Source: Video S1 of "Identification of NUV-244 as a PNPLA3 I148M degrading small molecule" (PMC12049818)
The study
PNPLA3 is a protein found on the surface of lipid droplets, and its I148M variant is linked to fatty liver disease. The authors screened a large compound library by imaging human liver-derived cells, looking for small molecules that act on PNPLA3 I148M. NUV-244 is one compound chosen for follow-up.

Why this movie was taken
To follow lipid droplets in living Huh7 cells (human hepatocellular carcinoma line) with and without the introduced variant and the compound. Four panels: left, parental Huh7; right, Huh7 stably expressing PNPLA3 I148M-tagRFP; top, DMSO (solvent control); bottom, 5 µM NUV-244. Treatment lasted 24 h before imaging began. Gray is BODIPY, a lipid droplet stain; the tagRFP signal is not shown. One image about every 2.5 min for about 5 h; the printed clock is h:min:s and runs from 00:00:00 to 04:53:45. Scale bar about 10 µm, according to the caption.

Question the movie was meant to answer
Do the size, arrangement and movement of lipid droplets differ between the two cell lines, and between DMSO and NUV-244 treatment?

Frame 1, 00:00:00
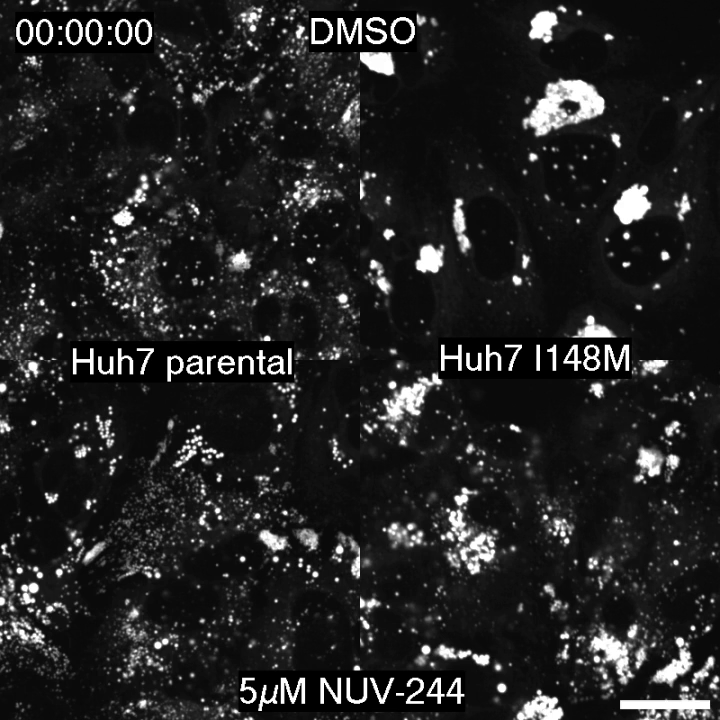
Each lipid droplet is a core of triglyceride and sterol ester under a phospholipid monolayer, where enzymes and coat proteins control storage and release. Hepatocytes build droplets at the ER, move them along microtubules and consume them by lipolysis and lipophagy. Other work shows that PNPLA3 I148M resists degradation, accumulates on droplets and probably restrains ATGL-driven lipolysis by sequestering its co-activator, CGI-58. The experiment asks whether the variant also changes how droplets are arranged and move, and whether NUV-244 alters this.

After 24 h of treatment, the cells already differ. Parental cells in DMSO keep many small BODIPY-stained droplets scattered through the cytoplasm. I148M cells in DMSO instead pack much of their neutral lipid into a few dense masses, often beside the nucleus, leaving the surrounding cytoplasm sparse. Their knobbly outlines suggest clustered droplets rather than single giant ones, although saturation hides the boundaries. I148M cells in NUV-244 hold looser clusters with individual droplets visible and more droplets between them, an intermediate arrangement. Parental cells in NUV-244 remain mostly dispersed but vary, from one cell full of very fine droplets to neighbours with larger ones. Spots over nuclei could be nuclear droplets or lie above or below. One field per condition, without motion, cannot yet explain these differences.

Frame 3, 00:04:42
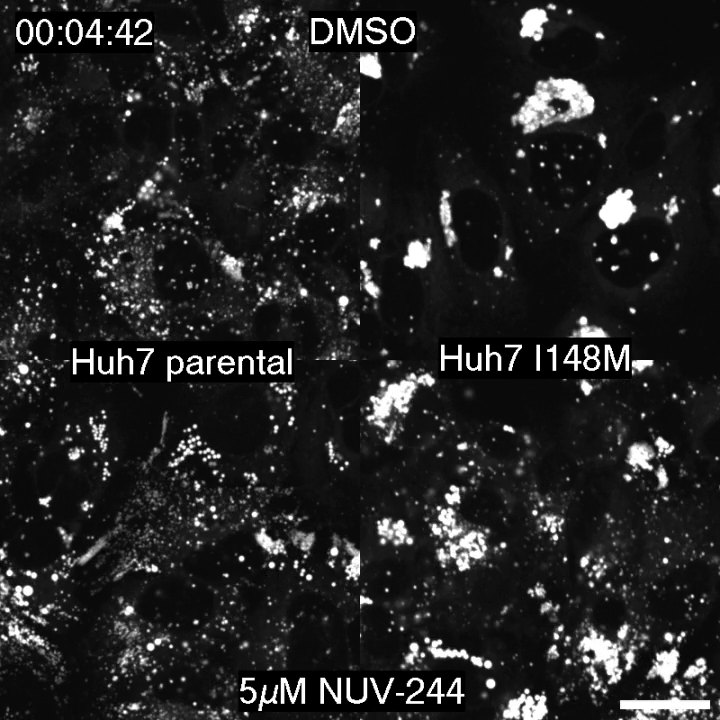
I148M cells in DMSO keep their droplet masses intact for nearly five minutes. The masses shift together with the neighbouring nuclei, as expected from stage drift, so this is not droplet transport. The irregular mass with a central gap now shows packed granules, which supports a cluster of separate droplets rather than one giant droplet. Such cohesion suggests that droplets are tethered or crowded together, though the movie does not show what holds them. Spots over one nucleus also keep their spacing, fitting nuclear or nucleus-attached droplets without proving either.

Parental cells in DMSO rearrange more: a compact cluster beside a nucleus becomes elongated, and many fine droplets cannot be matched between images, probably through microtubule transport and Brownian motion, with focus changes contributing. I148M cells in NUV-244 keep their main clusters, but one acquires a visible tail of droplets, suggesting looser packing. In parental cells with NUV-244, larger droplet groups persist while finer ones shift. The interval is too short to infer lipid loss or cluster dispersal.

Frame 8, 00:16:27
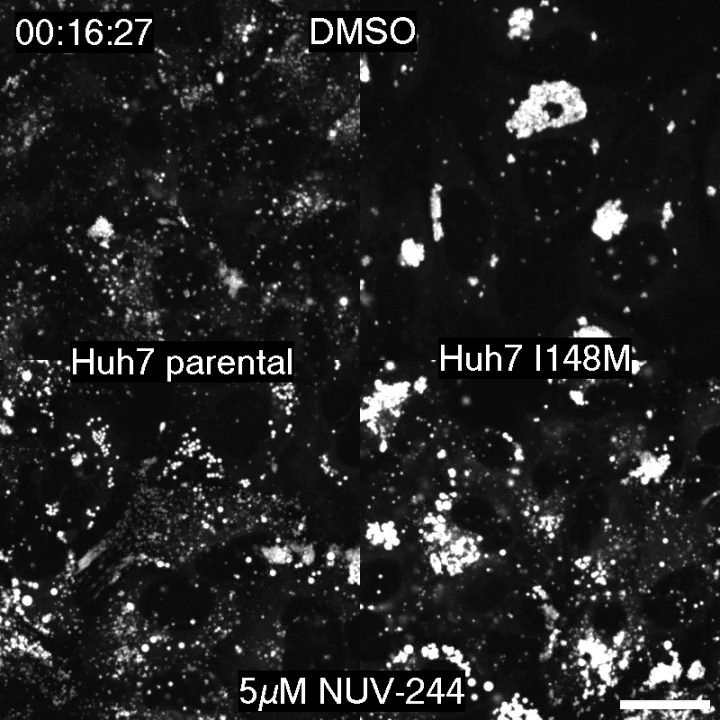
I148M cells in DMSO hold their droplet masses together for another 12 minutes: the mass with the central gap and the rod of droplets beside a nucleus barely change shape. Granules now show in several masses that looked solid, strengthening the case for crowded separate droplets. Spots over the nuclei fade as the focal plane shifts, so their fading is not evidence of lipid use.

I148M cells in NUV-244 remodel their clusters more. The cluster with a tail separates into lobes, then gathers into one compact body by about 12 minutes, and a row of droplets bends into an arc. The tail therefore did not mark lasting dispersal; these droplets probably rearrange through motor pulling and cytoplasmic flow, although refocusing coincides with the regathering.

Parental cells keep a few compact groups in both treatments, while their finer droplets are too numerous to track. The dimmer DMSO panel probably reflects focus, not lipolysis.

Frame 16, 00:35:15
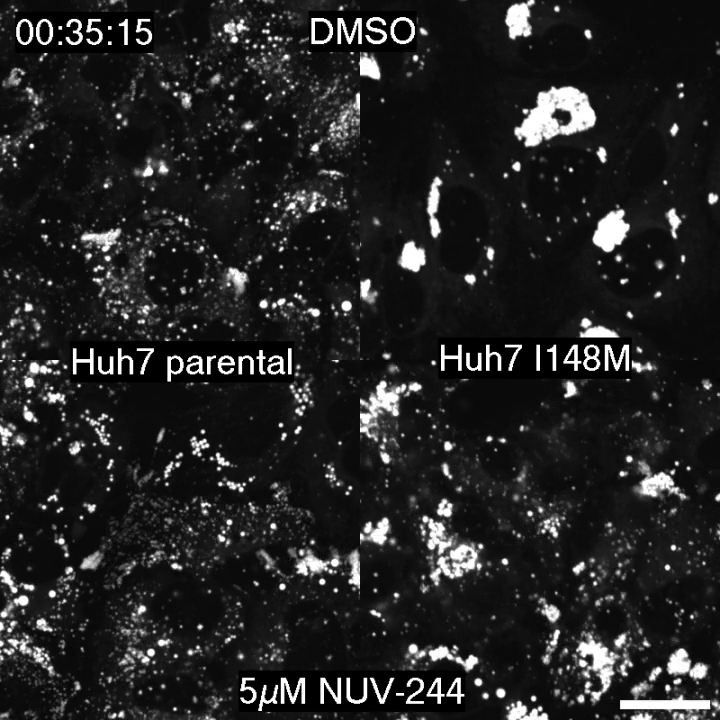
I148M cells in DMSO still hold their lipid in nearly immobile clusters after another 19 minutes. The mass with the central gap keeps its outline, and the rod beside a nucleus only bends slightly. Tethering or tight crowding probably limits exchange, although dense packing could hide movement inside. The spots over nuclei have returned as focus improved, confirming that their earlier fading was not lipid use.

I148M cells in NUV-244 keep reorganizing at the scale of small groups. One loose perinuclear group spreads into separate droplets by about 26–28 minutes, while a nearby strand gathers part of its length into a compact knot. Thus droplets move both apart and together, without net dispersal; the large cluster stays in place. The fainter droplets at the end partly reflect focus, so they do not show lipolysis.

Parental cells also rearrange: a compact DMSO cluster flattens, and a NUV-244 group opens into a chain. Motor transport and cytoplasmic flow could produce both.

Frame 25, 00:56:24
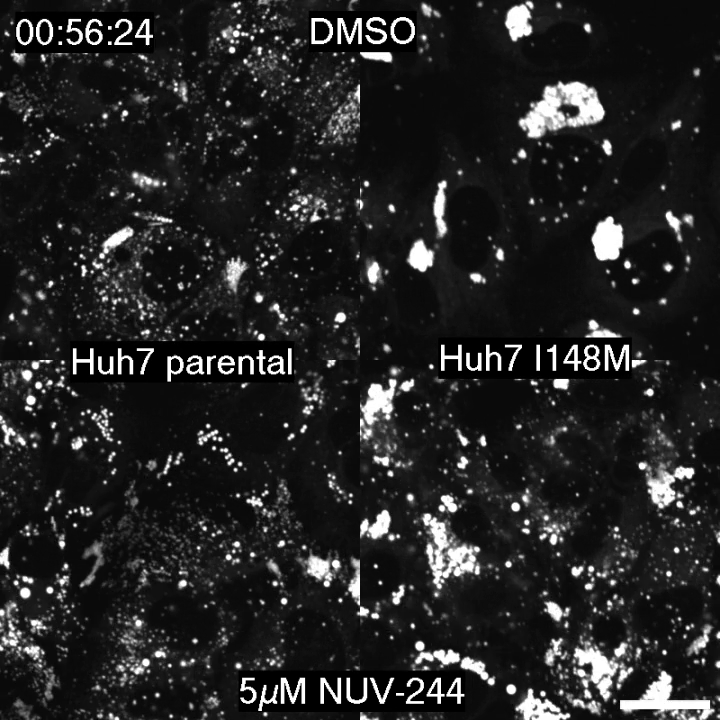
I148M cells in DMSO keep their lipid in the same few masses for another 21 minutes. The mass with the central gap only tilts as its gap narrows, while one beside a nucleus becomes a compact, upright oval. Slow deformation without visible shedding or fusion fits crowded droplets moving as a cohesive unit.

I148M cells in NUV-244 rearrange droplets within and around their clusters. A ring of droplets in the large cluster fills in within minutes, leaving a triangular, still granular aggregate, and the strand below the nearby knot is gone by 47 minutes. The aggregate itself persists, so the compound has loosened packing at most, not abolished clustering. The surrounding fine droplets brighten and dim repeatedly, indicating focus rather than lipid synthesis or use.

In parental DMSO cells, the flattened body beside a nucleus condenses into an oblique rod. Its droplets are unresolved, so it may instead be BODIPY-stained membrane. A similar body in NUV-244 lengthens and curves, while nearby droplet chains rearrange, probably through cytoskeletal forces.

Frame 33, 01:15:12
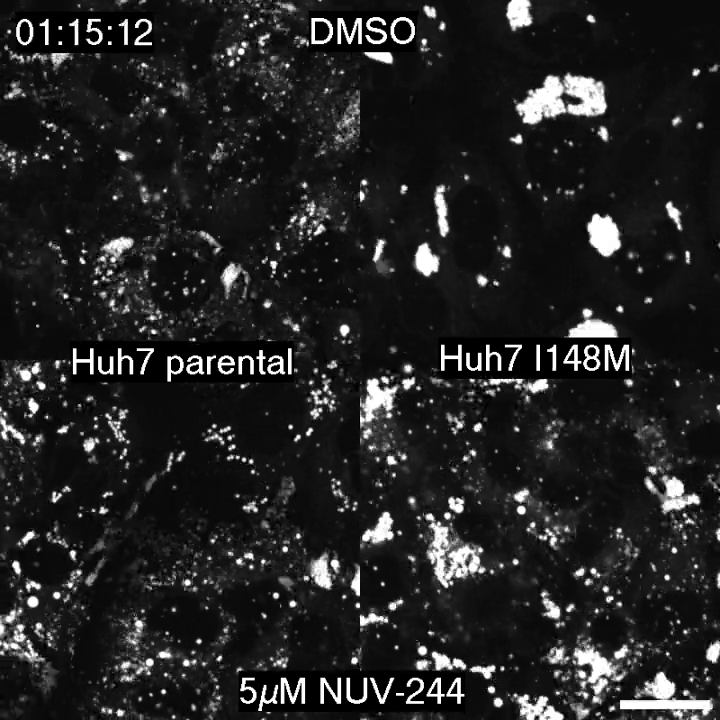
I148M cells in DMSO keep their lipid in cohesive masses for another 19 minutes, while NUV-244-treated I148M cells continue to rearrange theirs. In DMSO, the mass with the gap stays in one piece, but by 01:15 a notch has cut in from its outer edge toward the gap, so its droplets are beginning to come apart along a line. The oval beside a nucleus tilts, and neither mass visibly sheds droplets. One small body stretches into a short rod beside a dim patch, so cohesion does not mean complete immobility.

In NUV-244, the large I148M cluster stays in place but its droplets look more separated, while another cluster branches and then gathers into a compact, hooked body. A curved droplet row breaks into shorter groups. This again fits weaker packing, not net dispersal, although focus and grainier image compression from about 01:05 also affect how well droplets separate.

In parental NUV-244 cells, the curved body gives way to a long strand by the end, perhaps drawn out along cytoskeletal tracks or a cell edge. In parental DMSO cells, the oblique rod loosens while a speckled cluster becomes compact with a curved tail. These smooth, ribbon-like shapes may include stained membrane.

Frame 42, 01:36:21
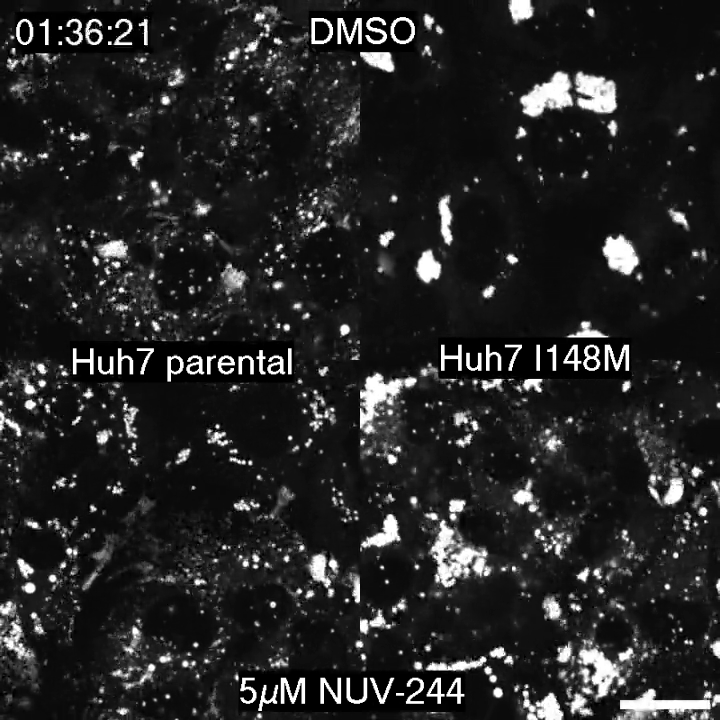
I148M cells in DMSO still shed no visible droplets, but their largest mass is not a fixed unit: by about 01:34 its outer notch and its gap have joined into a narrow cleft between two granular lobes that stay side by side. Weak adhesion between subclusters, or pulling by the cytoskeleton, could produce this slow opening without dispersal. The oval beside another nucleus shows internal seams late on as it dims slightly, probably through a focus change, again favouring packed droplets over one large one.

That second nucleus also changes. From about 01:27 it loses its clear outline, and the bright puncta over it scatter or disappear within ten minutes, some coming to lie against the oval. The cell edge beyond the oval starts to pull back. Breakdown of the nuclear envelope as the cell enters division would explain this; a cell rounding up so that its nucleus leaves focus is the alternative.

I148M cells in NUV-244 keep their large cluster while smaller groups reshape: the hooked body opens into a cup and nearby droplets line up in a row. In parental NUV-244 cells, the long strand breaks into dim, sheet-like pieces, strengthening the suspicion of stained membrane. The parental DMSO cluster loses its curved tail and rounds up.

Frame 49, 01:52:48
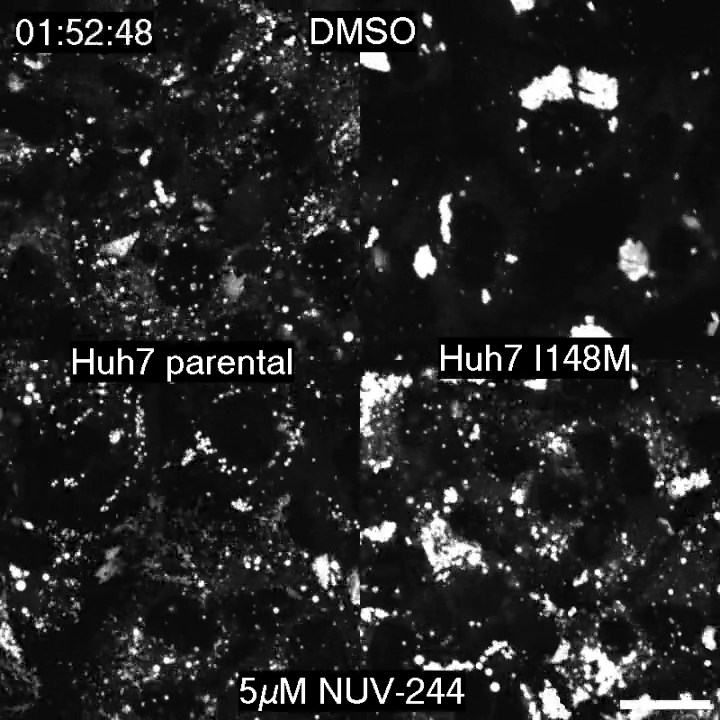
I148M cells in DMSO keep their masses cohesive for another 16 minutes. The two lobes of the largest mass tilt into an arch over the nucleus, and the cleft stays open without widening into dispersal. The oval now shows clear internal seams as it dims. A focus change probably unmasked them, because its outline persists; this adds to the evidence for packed droplets and does not indicate lipid loss.

The cell that carries the oval keeps changing shape: its edge retreats and leaves a widening dark space beside it, while the oval shifts about 2 µm with the cell. A stain-free zone remains next to the oval where the nucleus was. In a dividing cell this could be the spindle region, which membranes mostly leave free, but without a DNA marker it could also be the nucleus seen out of focus.

I148M cells in NUV-244 keep remodelling small groups while the large cluster stays put. The cup narrows and then becomes an elongated granular body, while a nearby compact group loosens into separate droplets.

In parental NUV-244 cells, two droplet groups converge beside a nucleus and others align in a long curved chain, probably along cytoskeletal tracks or a cell edge. The sheet-like remnants keep shrinking. The compact parental DMSO cluster becomes wedge-shaped.

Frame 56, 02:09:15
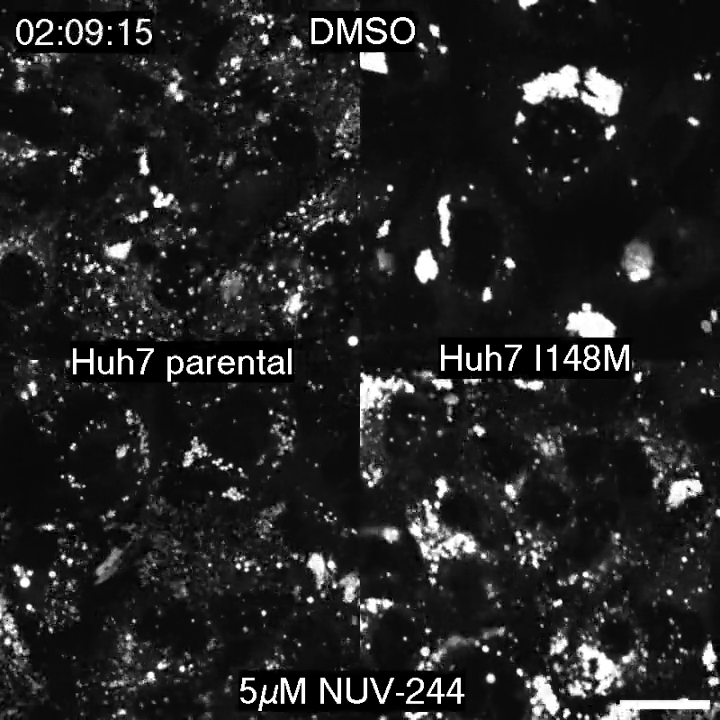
I148M cells in DMSO still hold their droplets as cohesive masses: the two lobes over the nucleus tilt slightly but remain side by side, more than half an hour after the cleft formed. The oval loses its visible seams as its upper part dims, but its outline persists, so focus is a better explanation than fusion or lipolysis. Its cell keeps drawing in: by 02:09 the stain-free zone beside the oval has shrunk to a slit and the cytoplasm around it looks hazy, as expected if the cell is rounding up, probably for division.

I148M cells in NUV-244 keep reshaping theirs. The large triangular cluster stays in place, with a short string of droplets now trailing from it, while another cluster shortens into a rounder body. From about 02:02, one compact body becomes a dim streak with a bright tip, and a droplet row gives way to a smooth ribbon. Pulling along the cytoskeleton or stained membrane could produce these shapes, but defocus may contribute, so they do not show lipid loss.

In parental DMSO cells, a compact group becomes conspicuous within five minutes, showing that parental droplets can cluster too. In parental NUV-244 cells, the long droplet chain fragments, while a sheet-like remnant narrows into a spindle instead of disappearing.

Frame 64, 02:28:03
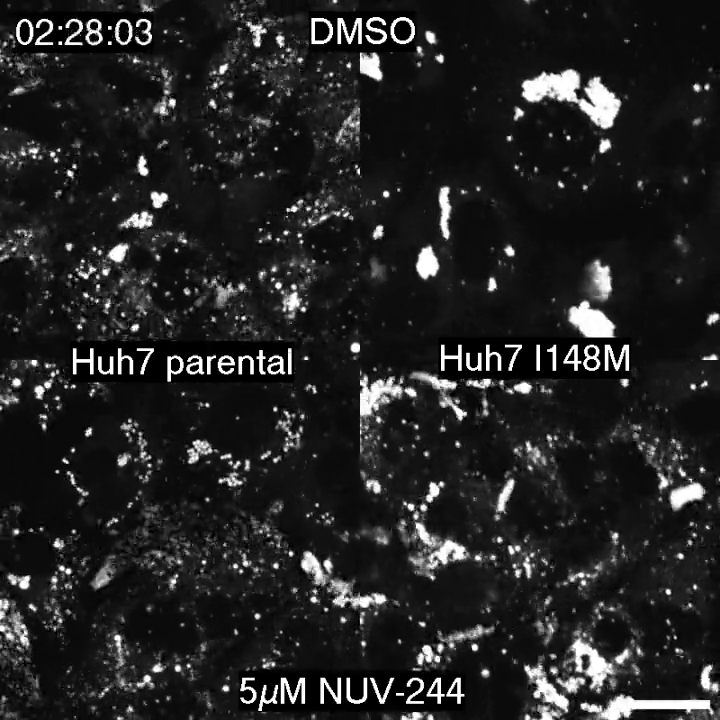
I148M cells in DMSO appear to divide, and a droplet mass travels with one half without coming apart. The cell carrying the oval becomes hazy around 02:14, its cytoplasm narrows from about 02:21, and by 02:28 a dark gap separates two bodies: one holds the oval, the other only small droplet groups. With the earlier loss of the nuclear outline, this probably is cytokinesis sharing the droplets unequally, though DNA is unlabelled. The oval moves 4-5 µm in 19 minutes and ends beside a mass that probably lies in a neighbouring cell. Its dimming fits a rounded cell lifting out of focus. The other masses barely shift, so this is not stage drift. At 02:23-02:26 the paired lobes of the largest mass are joined again by a thin bridge along the nuclear edge, while the outer cleft stays open.

I148M cells in NUV-244 reorganize within clusters. The triangular cluster thins, leaving one arm as a string of separate droplets and a smaller granular body. This is its clearest loosening so far, although part turns hazy, so focus may contribute. Nearby, a small group lengthens into a rod, and another cluster becomes compact and block-shaped, so the compound does not prevent gathering.

In parental NUV-244 cells, droplets form clearer arcs around nuclei and two groups join into a band. In parental DMSO cells, a row gathers into a granular cluster.

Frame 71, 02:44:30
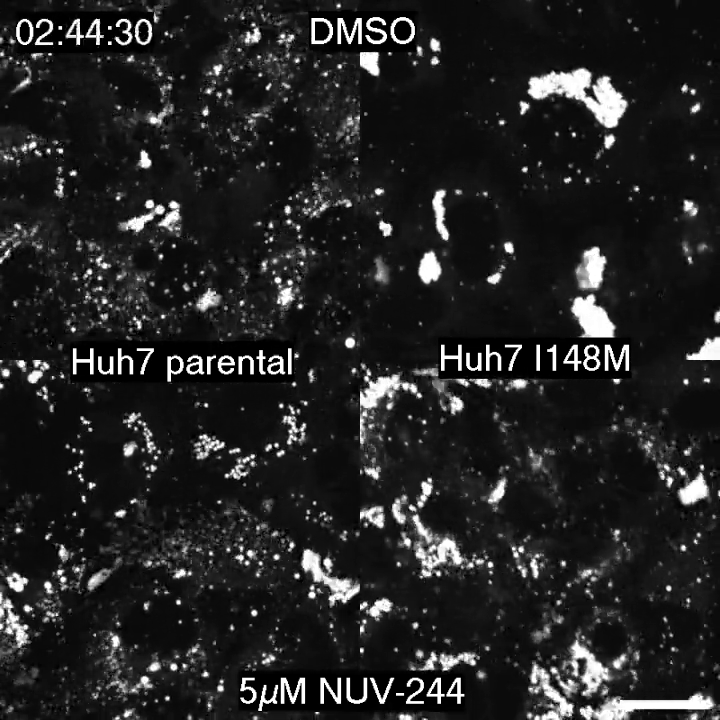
I148M cells in DMSO strengthen the bridge between the two lobes of their largest mass without closing the cleft. The thin strand along the nuclear edge grows brighter by about 02:40, so the lobes form an arch joined at its inner side, while a V-shaped outer cleft stays open. Subclusters can therefore part and reconnect locally without shedding droplets, as weak adhesion or outside pulling would allow. The oval and its neighbour touch or nearly touch around 02:33, then separate by a narrow gap, so contact has not become fusion; if they belong to different cells, plasma membranes would keep them apart. In the other body of the probably divided cell, small droplets gather into brighter groups, and the dark space between the two bodies begins to fill with cytoplasm. Another mass enters at the edge of the field.

I148M cells in NUV-244 rearrange smaller units faster. The string of droplets and the thinned cluster form a hooked pair of arms joined to a granular base, with separate droplets still visible. A nearby rod shortens, and a ribbon breaks into a grainy group, suggesting that droplets made up at least part of it.

Parental cells do both too: in DMSO, separate groups converge into one elongated cluster, while in NUV-244 an arc beside a nucleus straightens into a sparse line, probably through cytoskeletal transport.

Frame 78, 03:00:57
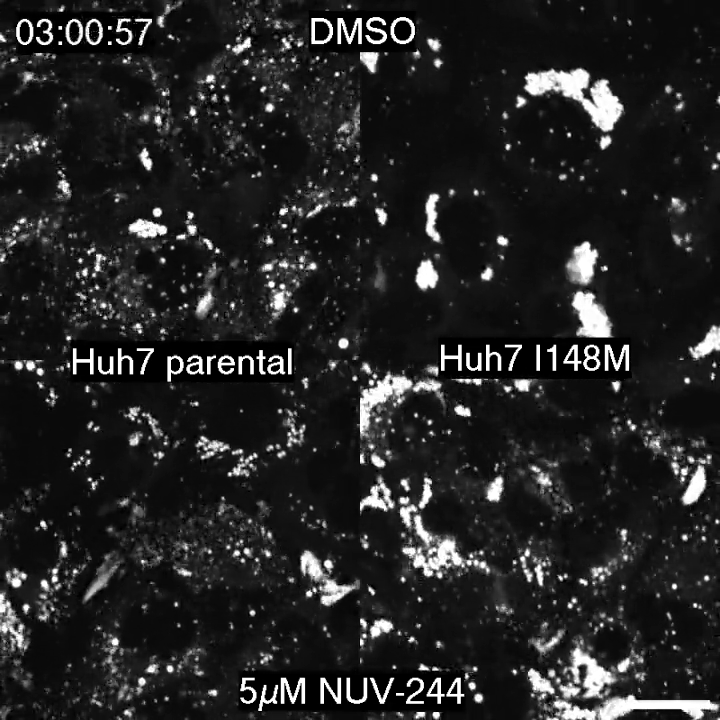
I148M cells in DMSO keep their droplet masses cohesive for another 16 minutes. The largest stays arched over the nucleus, its lobes joined only by the thin inner bridge while the outer cleft remains open, so its subclusters touch without visibly merging. The travelled oval and its neighbour also remain separate, as contact between crowded droplets, or masses in different cells, would predict.

I148M cells in NUV-244 change less than in the previous interval: the hooked arms persist but look more beaded, and separate droplets trail from the granular cluster at their base. This again fits looser packing. Elsewhere, a block-shaped cluster narrows into a spindle.

Parental DMSO cells gather an elongated cluster into a compact body by about 02:56, leaving a few droplets along the neighbouring nucleus, while another cluster becomes a smooth spindle. The parental NUV-244 spindle lengthens and broadens. Because spindles occur in both lines and both treatments of parental cells, they are probably not specific to the variant or compound; cytoskeletal stretching, stained membrane or tilt could produce them.

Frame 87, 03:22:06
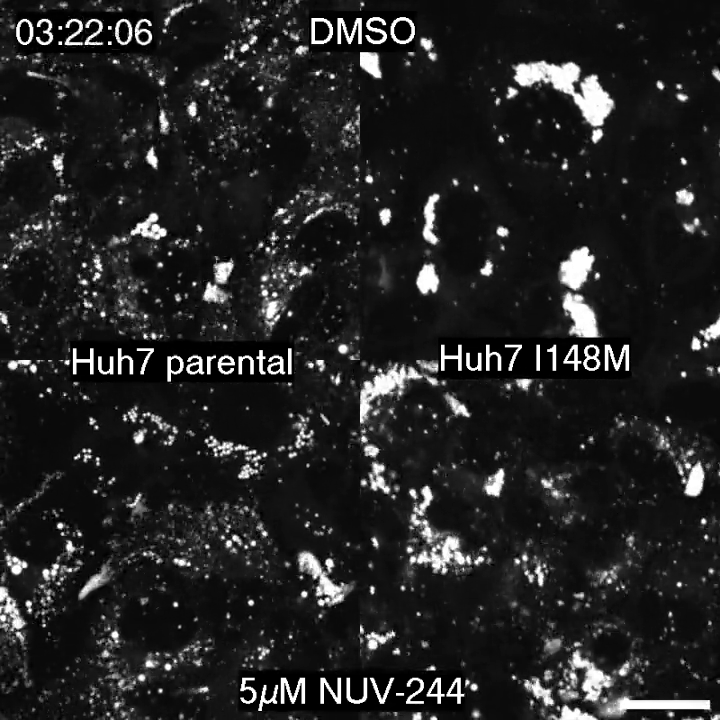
I148M cells in NUV-244 keep re-forming small droplet groups without dispersing their clusters. A separate body near one nucleus becomes joined by a tapered, hazy bridge to the droplet arc around that nucleus by about 03:12, and the link persists. The bridge could be unresolved droplets drawn along the cytoskeleton, or stained membrane. Nearby, the hooked pair of arms folds into one beaded strand by 03:22, while its granular base stays in place.

I148M cells in DMSO change far less: the cleft arch keeps its form, and the oval and its neighbour stay separate after almost an hour close together. The oval's knobbly outline and brightness return as focus improves, so its long dimming was not lipid loss. In the body that separated from the oval earlier, a ring-shaped outline like a nucleus appears beneath its droplets by about 03:20, as expected if a daughter cell is flattening after division.

In parental DMSO cells, a smooth spindle gives way to a lumpy, two-part body, and a compact cluster resolves into distinct round droplets, so parental clustering need not involve fusion. In parental NUV-244 cells, droplet chains look more beaded, partly through focus, and the spindle shortens.

